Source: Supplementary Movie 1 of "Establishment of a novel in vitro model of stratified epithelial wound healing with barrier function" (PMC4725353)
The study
The authors grow telomerase-immortalized human corneal-limbal epithelial cells on plastic, first to confluence and then for 7 days in medium with calf serum and EGF so that they form several layers. They make circular wounds by pressing and rotating a dermal punch and scraping away the cells inside, then study how the culture responds.

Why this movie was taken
It is the direct view of one wound over time. It is phase contrast with a 10x objective, a single panel, with no fluorescent marker; grey levels show only optical contrast. The punch also cuts a concentric incision groove into the plastic around the wound. The wound is most likely the 1 mm punch type kept in serum-containing medium, as in the paper's tracking experiments, but the caption does not say so. Images were acquired every 5 min for about 72 h; the file has about 432 distinct frames, so roughly 10 min between them. Clock at top right; scale bar 250 µm.

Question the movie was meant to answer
How do the cells around a punch wound behave over three days, and what happens to the wounded area?

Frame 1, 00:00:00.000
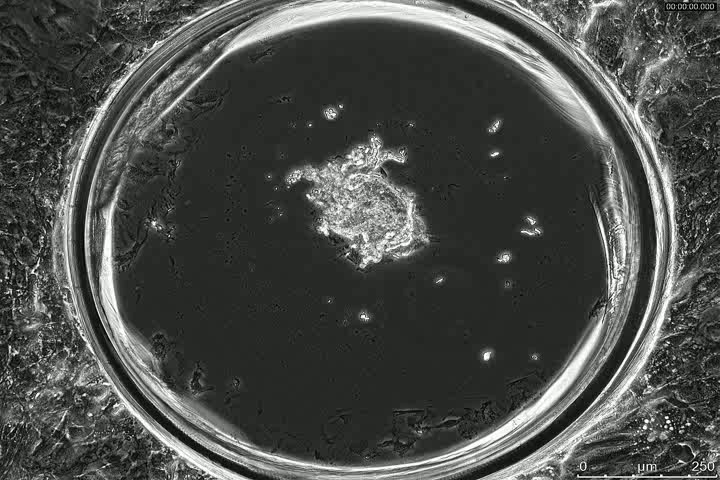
The stratified human corneal-limbal epithelium has just lost all its layers inside a punched circle, and the surviving sheet outside now has a free edge. In the living cornea, limbal stem cells and dividing basal cells replenish the epithelium, while desmosomes and adherens junctions hold its layers together. After wounding, cells at the margin typically lose contact restraint, receive EGF-receptor signals from damaged neighbours, extend lamellipodia and crawl in as a connected sheet, with proliferation behind them replacing lost cells. This culture, a week past confluence in serum and EGF, models that response on plastic, without stroma, nerves or tears. The movie will test whether and how the cells re-cover the gap, and whether they rebuild a layered tissue there.

At time zero the floor is essentially bare. The dense, irregular textured island near the centre is probably a remnant of the scraped cell sheet, and the small bright bodies are probably detached or dying cells; their viability cannot be judged yet. Outside, overlapping cells form a crowded, uneven sheet, consistent with stratification. The incised groove, roughly 1 mm across and so fitting the 1 mm punch, separates sheet from gap, and cells must cross it to enter. No advancing front is visible inside yet.

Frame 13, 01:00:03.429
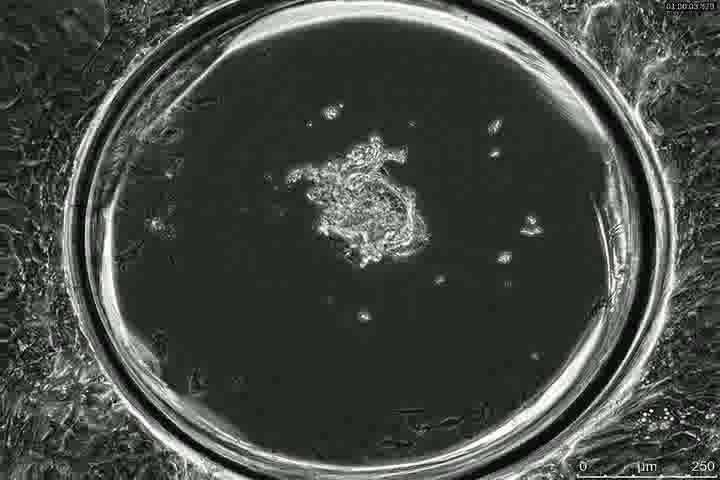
The epithelium is still in the lag before re-covering: one hour after punching, no cell front has entered the wound. The marginal sheet outside the groove shows no dependable change yet. Its bright, raised patches look fainter on the left, but fine texture softens on every side at once, so much of this is probably compression. The drawn-out cells beyond the lower right rim were already there at time zero. Early relaxation of cells that have lost neighbours is possible but not shown. In cultured mouse corneal epithelium, a calcium wave passes within about three minutes of wounding and ERK is phosphorylated by ten, and cells start migrating within two hours (PMC1563477); none of that signalling is visible here.

The central remnant keeps nearly the same outline and sends out no spreading cells, so it has not seeded the floor. One small bright body disappeared within ten minutes, consistent with a loose cell or fragment drifting off. Fainter residue on the floor is blurred by compression and does not show clearance.

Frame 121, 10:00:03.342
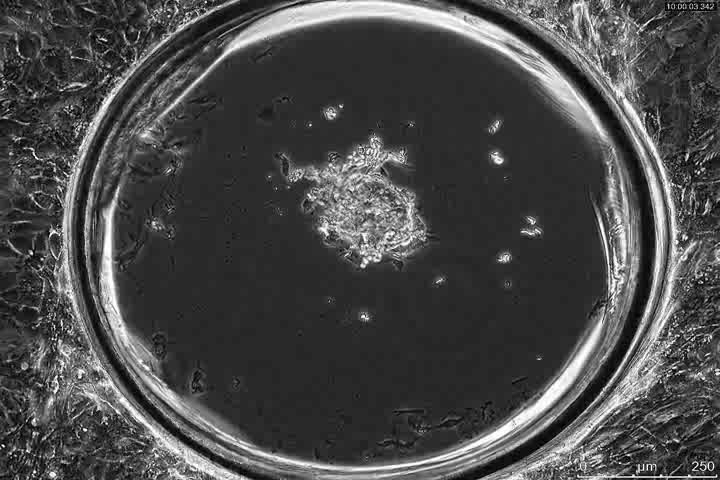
At ten hours the wound is still mostly bare, and no continuous front has crossed the groove. The first cells to move inside it come from within: the central remnant contains living, motile cells. A flat, dark cell emerged at its lower right by about three hours, moved up to the right edge by four, lingered there until about nine and then was no longer distinct, so it probably drew back into the mass. Another has spread beside the upper left and stays attached, while the mass has become more compact. This is probably adhesion and lamellipodial spreading onto plastic. A blurred dark profile farther out lasts less than ten minutes, so it is probably floating material or compression, not a settled cell. Dark profiles just inside the left rim could be spared or entering cells, but compression makes their arrival uncertain.

Outside, the sheet is remodelling: large, bright-edged outlines appear and shift position, and broader cell contours become visible at the left. Probably superficial cells are loosening or moving over the layers below, which is not yet re-covering the wound. The groove may be slowing entry.

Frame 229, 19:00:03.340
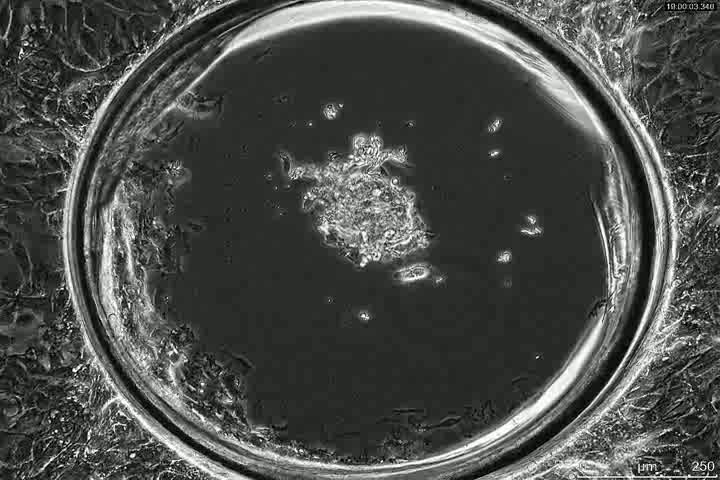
Re-covering has begun: the epithelium now enters the wound as a connected sheet, mainly from the left and lower left. Cells first appear on the groove's inner lip at the left by about 13 hours, line it by about 14.5, and merge into a band that reaches roughly 100 µm inward at lower left by 19 hours, while a much thinner band starts along the lower lip. The front stays cohesive and irregular, with few cells ahead, so the cells probably crawl on lamellipodia while cadherin junctions hold them together. The dark profiles inside that rim stayed put until the front reached them, so they did not lead it.

The upper and right margins are still bare, so the groove may delay entry unevenly; cells perhaps cross where it is shallowest. Crossing itself is hidden by the groove's optics, so cells spared within it could contribute. Bright ridges behind the margin suggest overlapping cells.

The central remnant contributes little: one cell spread from its lower edge and separated by about 16 hours, and no outgrowth followed.

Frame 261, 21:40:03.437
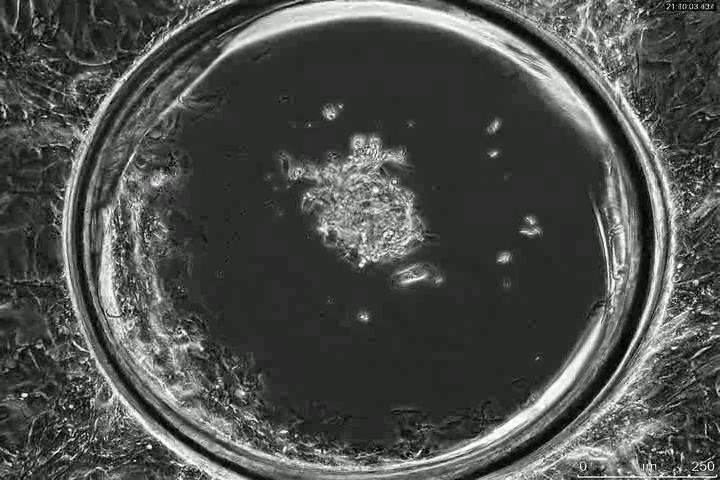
The epithelium keeps spreading into the wound as a layered sheet, not as a single file of pioneer cells. On the left and lower left the front has gained roughly 20 to 50 µm in under three hours, about 8 to 19 µm/h, at or below the low end of the 20 to 50 µm/h quoted for rat corneas in vivo (PMC1563477). It stays continuous, with few cells ahead, so cell contacts still hold. At lower left the bright ridge behind the front moves inward with it, and the ground it leaves toward the groove stays densely cellular. The ridge is probably the edge of a thicker, overlapping zone following flatter leaders, though a fold from crowding would look similar.

At the upper end of this front, one cell turned bright and compact by 19:20, then stayed irregular while neighbours spread past it. It could be rounding for mitosis or dying; no daughters are visible.

The band along the lower margin widens. The upper and right margins remain bare, and the remnant does not spread.

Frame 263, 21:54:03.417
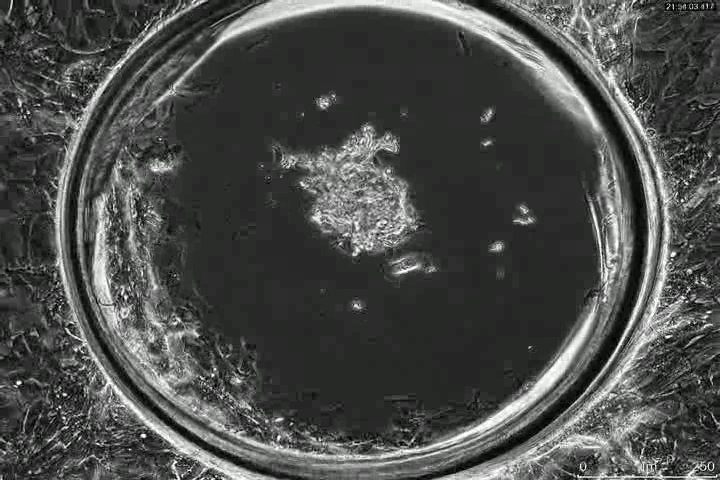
The epithelium made no clear advance in these 14 minutes. The groove, remnant and cell band all shifted together by roughly 25 µm, so this is a displacement of the dish or stage, not tissue contraction or migration. Measured against the groove, the left, lower-left and lower fronts hold their positions and stay continuous. That fits the earlier pace of about 10 to 20 µm/h, at which only a few micrometres of crawling would be expected here, too little to resolve.

The remnant's upper edge looks more drawn out, and some of its rounded bodies are less distinct. Its cells could be changing shape, but a slight focus change at the displacement could do the same, and no cell leaves it. The bright cell at the upper end of the left front persists without visible daughters, so its fate is still open.

A small dark profile on the right inner lip, present in both frames, could be a first cell there or a flaw in the plastic.

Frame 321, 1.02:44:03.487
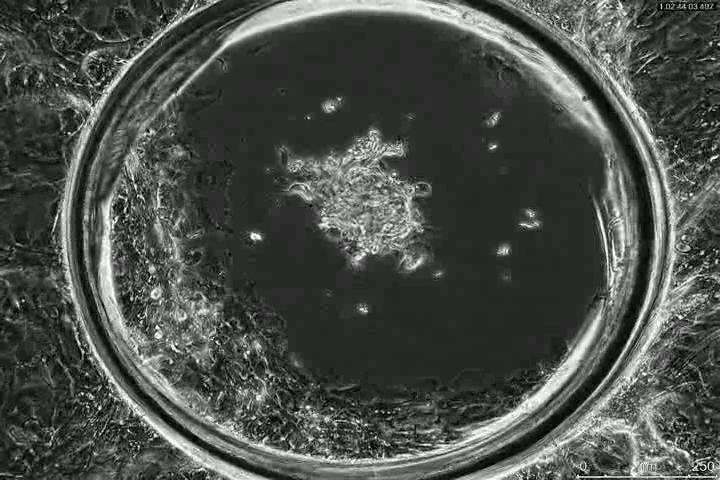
The epithelium keeps closing the wound as a coherent sheet. Measured against the groove, the left, lower-left and lower fronts gain roughly 60 to 90 µm in almost five hours, about 13 to 19 µm/h. Low-contrast, flat cells lead, while the thicker ridge follows more slowly and breaks into a broad, crowded zone. This fits flat leaders crawling ahead of a sheet that piles up behind them; whether migration or division supplies those extra cells cannot be told.

Entry is also spreading around the rim. The lower band extends toward the right, cells line more of the upper-left lip, and faint texture at the upper right is probably the first entry there. The right lip shows no outgrowth.

The remnant's separated cell rounds up around 25 h, then spreads again against the remnant. Mitotic rounding or loosened adhesion could explain this, but no daughters appear. A bright body on the floor from about 26 h is probably a shed cell that settled. The bright cell in the left front is now surrounded by the sheet, its fate unresolved.

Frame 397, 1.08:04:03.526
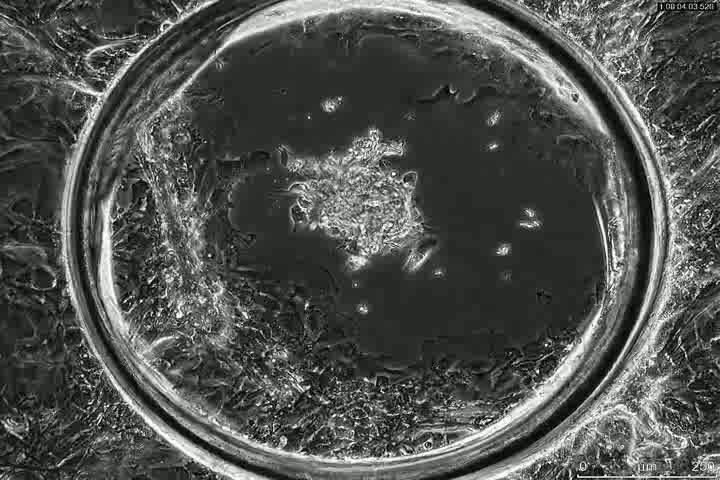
The epithelium now closes the wound from several sides, but at different speeds. The upper right, where the last note suspected a first entry, has a real front: cells emerge from the lip from about 28 to 29 h and reach roughly 100 µm inward with scalloped, probably lamellipodial edges. Thin bands line the top, and a flat profile, probably a cell, appears near the lower right rim.

Between lower left and bottom, a thin, smooth-edged flat zone moves furthest, about 115 to 130 µm or 18 to 20 µm/h, with crowded cells filling in behind; the upper part of the left front does nearly as well, while the lower front toward the right makes about 11 µm/h. The mid-left edge gains about 50 µm by 29 h and then stalls while its thick ridge keeps moving inward, so overlapping cells are catching up with their leaders. Local differences in adhesion or in the push from behind could explain the uneven pace.

On the left edge of the remnant, a cell rounds and re-spreads more than once, suggesting live, unstable attachment. The floor body seen at 26 h has gone from its place; whether it drifted, spread or joined the front is unclear.

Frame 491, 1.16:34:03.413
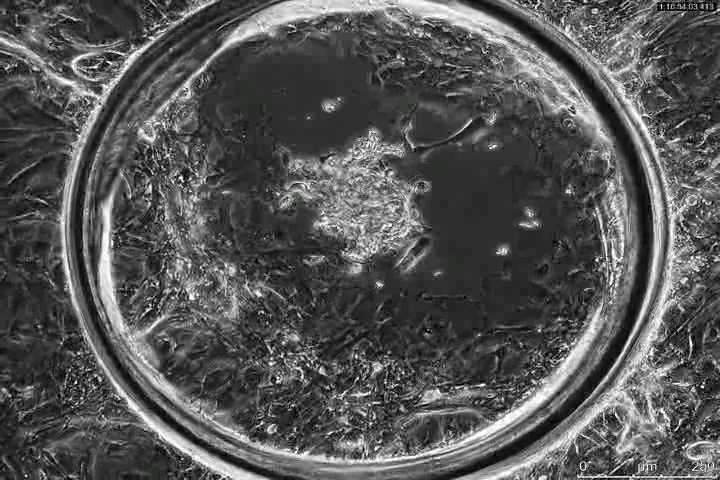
The epithelium now closes the wound from nearly the whole rim, and its front has reached the central remnant. It meets the remnant's lower left edge by about 36.5 h. The right half of the lower front, earlier the slow part, gains roughly 90 to 115 µm in about eight hours, about 11 to 16 µm/h. Cells also advance from the top and upper right, and the right lip, long inactive, sends in cells from about 37 h that now form a textured band. The late starters thus remained able to migrate; the groove may only have delayed them.

The mid-left edge stalls, and its upper part thins or draws back by about 40 µm around 35 to 37 h, before flat, rounded cells fill toward the remnant, perhaps through unstable protrusion. At the upper right, a thin, curved cell border reaches the remnant by about 39 h. It could be the tensed rim of a broad lamella or an elongated cell bordering a small hole.

A bright body below the remnant moves about 60 µm inward within an hour, from about 40 h, after the sheet has reached it. That is faster than the front, so a cell probably carries it. Bare floor persists at the upper left and right of the remnant. Fusion with the remnant is not established.

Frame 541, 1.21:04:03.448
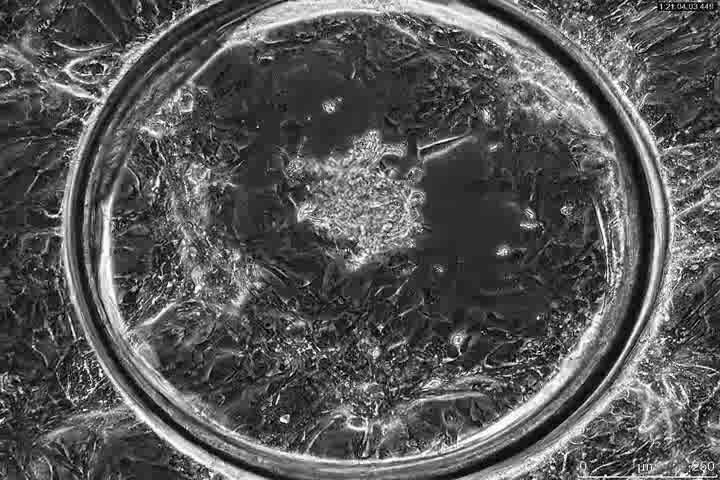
The epithelium continues closing the wound by collective crawling, now fastest around the upper left. Cells from the upper-left and upper rim take roughly 70 to 100 µm of floor, about 15 to 25 µm/h. The lower and right fronts advance less, leaving bare floor above and to the right of the remnant. Behind the left front, the thick ridge shifts inward, so overlapping cells are still following their leaders.

The remnant's separated cell disappears as a distinct outline between about 41.4 and 42.4 h, just as the sheet arrives. It probably flattened into the sheet or rejoined the remnant, though detachment is possible. The curved border at the upper right straightens and persists, bordering bare floor. This favours tension between remnant and sheet, carried by either a stretched cell or an actin-rich edge.

A rounded cell appears within the lower sheet by about 44 h. It could be mitotic or extruding; no daughters are visible. Contact with the remnant is extensive, but fusion remains unproven.

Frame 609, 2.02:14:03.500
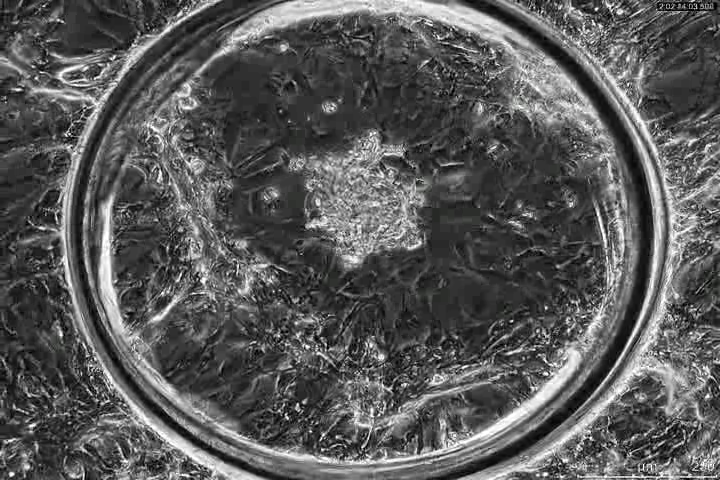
The epithelium has now nearly re-covered the wound: the separate fronts converge around the remnant and leave almost no recognisably bare floor. The gap above and to the upper left of the remnant carries cell texture by about 48 h. The last one, to its right, shrinks from its outer and lower sides and carries cell borders by about 50 h. That gap was roughly 150 µm wide at 45 h; its outer edge advanced at about 17 to 25 µm/h, much like earlier fronts, and the last strip beside the remnant then filled within about two hours. Confluence cannot be proved, because very thin lamellae give little contrast.

The tense curved border beside the remnant shortens into a lens by about 48.7 h, then fades to faint streaks. This suggests its tension was lost as neighbours closed in, but does not settle whether it was a cell or an edge.

Behind the fronts, the left ridge narrows into a strand and the lower one lengthens, probably as overlapping cells align or contract. The remnant stays a distinct, encircled mass. The rounded cell in the lower sheet is gone, without visible daughters; another rounds up left of the remnant by about 49 h.

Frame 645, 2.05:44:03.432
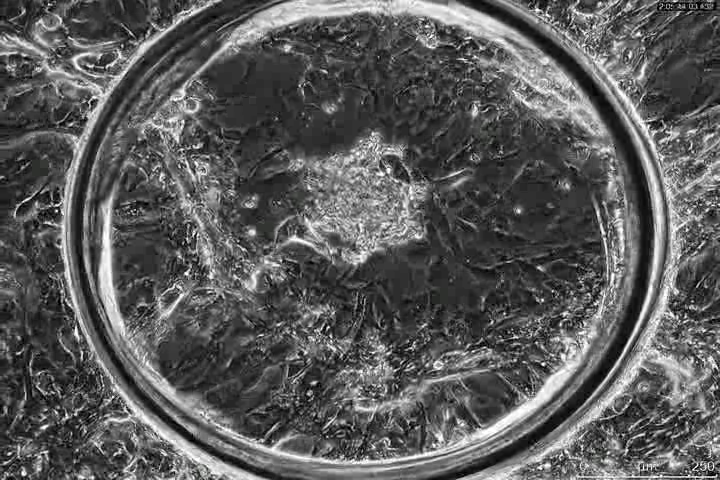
With almost no free floor left to invade, the epithelium shifts from closing the wound to rearranging within it. Long cells now fan out beside the remnant's lower right, where the last gap was, from about 51 h, strengthening the case for cover there. At the upper left the opposite happens: cell texture that had crossed that zone by about 48 h begins to fade from about 51 h, leaving a smooth area with a few thin, dark streaks. The sheet there is probably flattening, or its thicker part is drawing back.

The remnant, quiet for hours, changes abruptly. A dark window opens in its upper right by about 52 h. Near 53 h, within ten minutes, its lower-left margin opens into bright, looped strands around darker patches, and these persist. That is too fast for ordinary crawling here, so probably a tense edge tore, peeled or folded, perhaps pulled by attached sheet cells. Superficial cells lifting off a layer below is another possibility. To the remnant's right, the earlier curved border persists as a short, bright spindle, which favours an elongated cell.

The rounded cell left of the remnant is replaced by smaller bright bodies by about 52 h. They lie too far apart to call daughters confidently, so division and fragmentation both remain possible. Outside the groove, looped outlines at the upper left enlarge, suggesting continued loosening of upper layers.

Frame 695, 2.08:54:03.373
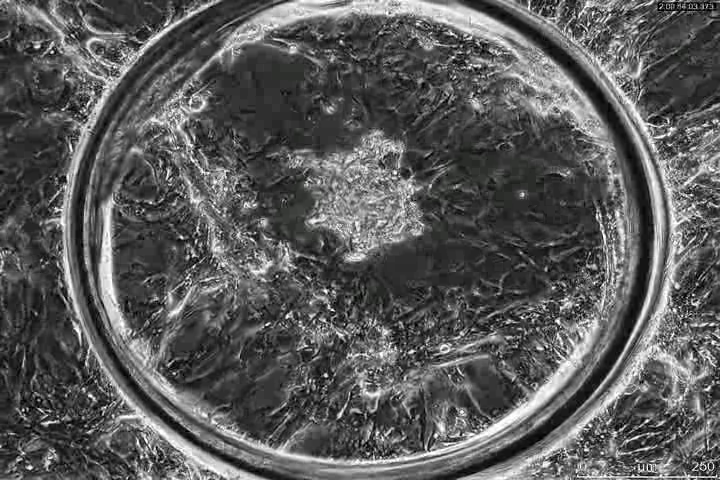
The epithelium keeps rearranging and now appears to shed loose material from the healed area. The looped strands at the remnant's lower-left margin last until about 57.1 h, then vanish within ten minutes, leaving a more compact mass with a cleaner edge. In the same frame that they are gone, at 57.2 h, a large, bright, stretched body lies to the remnant's right, and ten minutes later it too has disappeared. It is probably the released strand drifting past, which favours peeling of upper cells over lasting outgrowth, though the passage itself was not seen. A granular round body above the lower sheet also moves and vanishes within about an hour, as a loosely attached dead or shed cell would.

Just inside the left groove, curved outlines appear where the sheet is already established, suggesting that it is wrinkling or its upper layer is loosening. The neighbouring ridge narrows and shifts slightly inward, consistent with alignment or contraction. The fan of long cells beside the remnant becomes less distinct. The smooth upper-left zone reaches its lowest texture, though still above that of bare floor, so very thin cells probably remain there.

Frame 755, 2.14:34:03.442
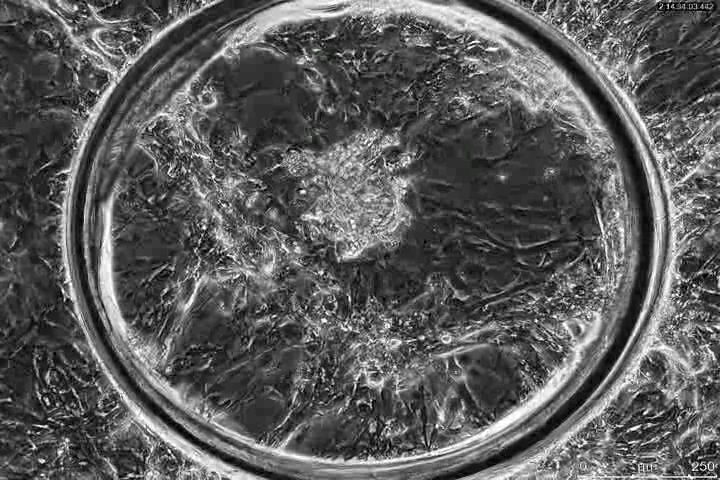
The epithelium, now with little or no open floor, keeps reorganising into an aligned sheet. Right of the remnant, where the last gap closed, long cell borders running between remnant and rim become distinct from about 60.5 h and persist, so that floor is clearly covered. The cells there probably thickened or aligned under tension, either of which would raise their contrast. The smooth upper-left zone also shrinks as cell texture re-enters from its right and lower sides, suggesting that cells move back in or very thin cells thicken. Some bare floor there is not excluded.

The remnant's right edge withdraws by up to roughly 25 µm, and the mass looks more diffuse, so it may be rounding up, flattening or losing upper cells. A granular round body appears at its upper left by about 61 h and stays attached, perhaps a blebbing cell or a small cluster. Cells also fill more of the space between remnant and left ridge, whose outline blurs into the sheet. A bright loop at the lower-right rim suggests local folding or lifting.

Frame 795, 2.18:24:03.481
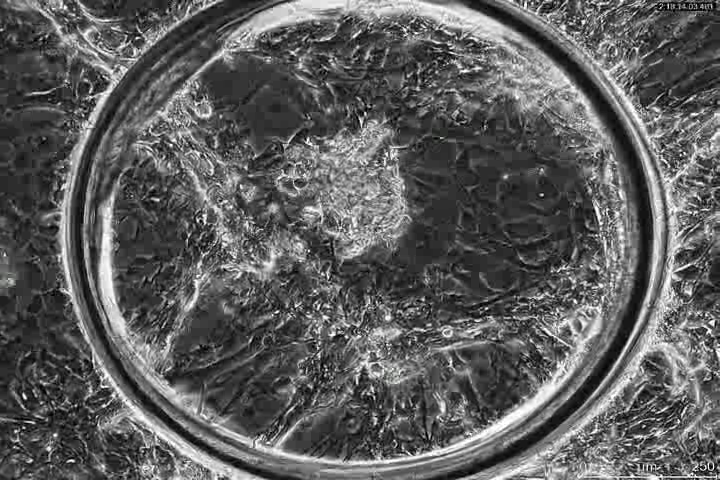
The epithelium is still settling, and the upper-left zone now has a sharper outline without becoming clearly bare. Beside the remnant its border sharpens from about 65 h into concave arcs meeting at points, as expected of cell edges held under tension between anchored spots; in other epithelia, concave edges close by purse-string-like contraction and convex ones by lamellipodial crawling (PMC12527913). The zone hardly shrinks. Because cell texture had crossed it around 48 h, and faint lines still run through it, the arcs probably bound thicker cells that have drawn back from a very thin layer; a reopened patch of bare floor is the alternative.

Right of the remnant, the long, parallel borders give way to curved, shorter outlines. The cells there probably become less stretched and more cobblestone-like as pull from both sides eases, so the aligned arrangement in my last note was only temporary.

At the remnant's left, the granular round body loses its outline by about 64 h; by 65 h a few bright-edged rings appear there and persist. These may be swelling, blebbing or rounded cells, possibly dying. The loops at the lower-right rim multiply, consistent with continued local folding or lifting.

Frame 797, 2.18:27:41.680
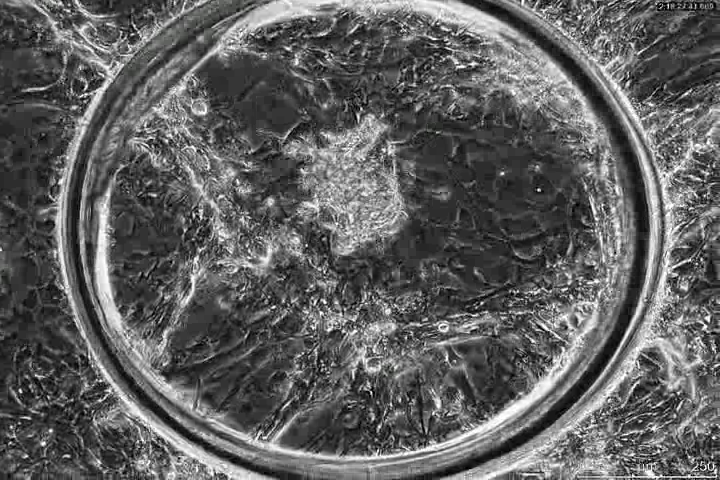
The epithelium makes no resolvable advance in these roughly 14 minutes. The groove and sheet shift together by roughly 10 µm, and the clock breaks its ten-minute rhythm, as it did at the displacement near 22 h, so the dish was probably disturbed or imaging restarted. Relative to the groove, the sheet, the long cells and the attached ring-shaped body near the lower right keep their places, and the smooth upper-left zone keeps its outline.

The exception is the remnant's left side: the bright-edged rings disappear, leaving a more compact mass. Crawling or re-spreading could hardly do this so fast. The rings were probably swollen, weakly attached cells or loosened upper-layer pieces swept off by moving medium, while firmly anchored cells stayed. A small focus change could also have hidden them, and may explain the fainter loops at the lower-right rim. A bright body newly visible to the remnant's right could be released material, but its origin is unseen.

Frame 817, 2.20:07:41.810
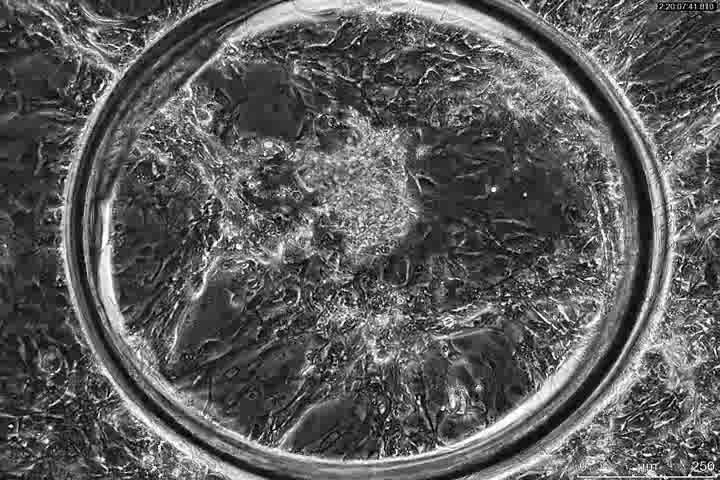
The epithelium is again moving cells across the smooth upper-left zone while the layers around it loosen and rearrange. Cell texture spreads in from the left and below, leaving a smaller low-contrast patch. By about 67.9 h, granular, bright cells gather along its lower border, and the pointed, concave edge there becomes less distinct. This fits cells crawling in and relieving edge tension, but thin lamellae or compression could mislead about what, if anything, is bare.

Ring-edged bodies reappear at the remnant's left by about the same time, so not all were permanently swept off; they could be newly rounding or blebbing cells. On the remnant's right edge, thin, bright strands lift away from about 67.3 h and persist, much like the earlier peeling at its lower left. The bright body seen to its right is gone by about 67 h, supporting loose material. The remnant looks more diffuse, probably flattening or mixing with neighbouring cells, although focus may contribute.

Near the lower rim and at the lower left, smooth areas enlarge or sharpen behind curved borders, on ground that was densely cellular a day earlier. These are probably very flat cells left as thicker, overlapping ones gather into strands; fluid-lifted blisters or small openings are possible.

